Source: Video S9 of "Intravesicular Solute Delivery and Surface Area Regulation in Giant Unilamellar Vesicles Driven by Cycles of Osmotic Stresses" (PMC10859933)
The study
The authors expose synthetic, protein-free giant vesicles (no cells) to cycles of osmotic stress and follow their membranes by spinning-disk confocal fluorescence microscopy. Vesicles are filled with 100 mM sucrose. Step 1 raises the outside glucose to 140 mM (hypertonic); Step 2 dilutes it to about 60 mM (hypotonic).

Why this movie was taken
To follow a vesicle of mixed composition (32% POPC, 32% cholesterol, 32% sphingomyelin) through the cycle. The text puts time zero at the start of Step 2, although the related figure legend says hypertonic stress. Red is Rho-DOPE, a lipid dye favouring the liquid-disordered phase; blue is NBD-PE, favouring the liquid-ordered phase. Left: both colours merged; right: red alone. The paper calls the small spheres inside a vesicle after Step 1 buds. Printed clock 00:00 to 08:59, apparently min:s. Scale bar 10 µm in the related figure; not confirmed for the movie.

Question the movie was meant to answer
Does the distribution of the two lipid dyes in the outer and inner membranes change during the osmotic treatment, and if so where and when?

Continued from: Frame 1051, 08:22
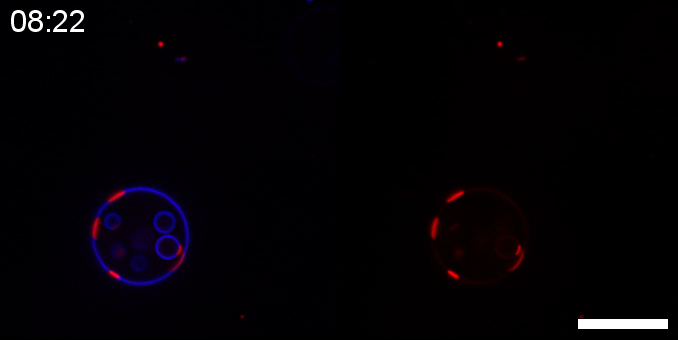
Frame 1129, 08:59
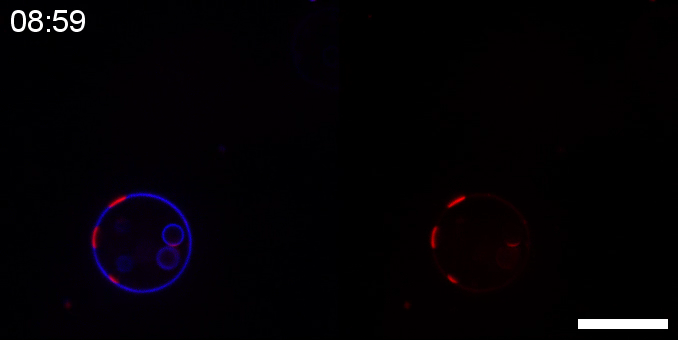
The bleached bud and the outer membrane meet at their Rho-DOPE-rich domains without visibly merging. From 08:28 to about 08:43 the bud's patch touches the merged patch on the lower right rim. By 08:54 the bud has drifted inward, its patch still turned toward that rim. A wide neck or full fusion there is therefore unlikely. Patch facing patch has now recurred since 05:36, which chance contact would rarely give, so a thin tether of disordered membrane remains plausible although none is resolved here.

The outer patch dims from about 08:43 and is gone from the plane by 08:54, while the three left-hand patches persist separately. It has probably diffused or tilted out of the plane, since a domain about 2.5 µm long would not remix in seconds while the others stay sharp.

By 08:59 the bleached bud softens out of focus and the bud beside it shows a Rho-DOPE arc. The outer membrane stays near 10.7 µm, with no clear swelling, and its buds come and go with focus rather than being recovered. The lasting change is lateral lipid sorting in both outer and inner membranes, which began after the bleaching pulse; the movie alone cannot attribute it to osmotic stress rather than illumination.

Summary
A protein-free vesicle stores surplus membrane as internal buds, while its fluid lipids can separate into disordered and ordered phases. At 00:00 the outer membrane and both main buds carried Rho-DOPE and NBD-PE all round. A bleaching pulse between 00:35 and 00:37 darkened Rho-DOPE in one bud and removed about half of it from the outer membrane. The bud held under about a tenth of its neighbour's Rho-DOPE until 00:51, then regained nearly half by 01:30. This excludes a wide neck but fits a thin tether; a strand from this bud appears to reach the outer membrane at 05:36–05:45.

Rho-DOPE spots marked the outer rim within seconds of the pulse: none or one before, three or four at 00:41, six or seven by 00:51. By 01:47 its continuous Rho-DOPE outline had faded by two thirds while NBD-PE stayed continuous. Buds sorted too, clearly by 02:33. Equatorial patches lengthened from about 1 µm at 04:18 to 1.3–2.4 µm at 08:59, if the bar is 10 µm, and two merged at 08:00.

The outer membrane measured about 11 µm at its sharp equator at 04:12 and 10.4–10.7 µm later. Neither clear swelling nor bud recovery was seen, and apparent size changes followed focus. The file runs on to 10:31 with both phases and the buds still present.

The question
Partly answered. Yes, dye distribution changed in both outer and inner membranes. Both dyes overlapped at 00:00. Outer Rho-DOPE became spotted from 00:41, then formed patches in an NBD-PE-rich membrane (03:32, 06:23, 08:59). Bud patches are clearest at 02:33, 05:20 and 08:59. NBD-PE weakens where Rho-DOPE gathers (06:24–06:27), although FRET could contribute.

This is mainly sorting within each membrane. The bleached bud's slow Rho-DOPE gain suggests some exchange, but dye recovery could mimic it. The dark bud at 00:41 was photobleached, not sorted. The movie cannot tie sorting to the osmotic step: it is a photobleaching movie, dilution is not marked, and spots followed the pulse. Another movie of this study, which matches the described mixed-composition experiment and shows no bleaching caption, keeps its outer membrane uniform until about 11 min and then sorts as well, so a bleaching pulse may not be required.

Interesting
1. *Sorting starts right after the light pulse.* Rim spots follow within seconds, and outer and inner membranes both form domains. Light-driven lipid oxidation could explain this, since peroxidation promotes phase separation in cell-derived vesicles (PMC10797634). Tension also promotes domains in osmotically swollen vesicles (PMC4197780). Timing: fairly sure; cause: unsure. Test: vary light dose, add an oxygen scavenger, and image unbleached, undiluted vesicles.

2. *Flexible strands rise from bud Rho-DOPE patches* (neighbour from about 02:40; bleached bud 05:18–05:45). They could be tubules of easily bent disordered membrane left from former necks, slowing but not stopping lipid exchange. Moderately sure they are tubules; unsure that they connect. Test: fast three-dimensional imaging, and bleaching the bud again while a strand is in view.

3. *Domains on one membrane fuse, but domains on two membranes only touch.* Two outer patches become one within 1.5 s at 08:00, whereas the bleached bud's patch touches the outer patch at 08:28–08:43 and then draws back. Hydration repulsion could block fusion between bilayers. Sure of the merger; fairly sure of the separation. Test: add calcium with anionic lipids to promote fusion.

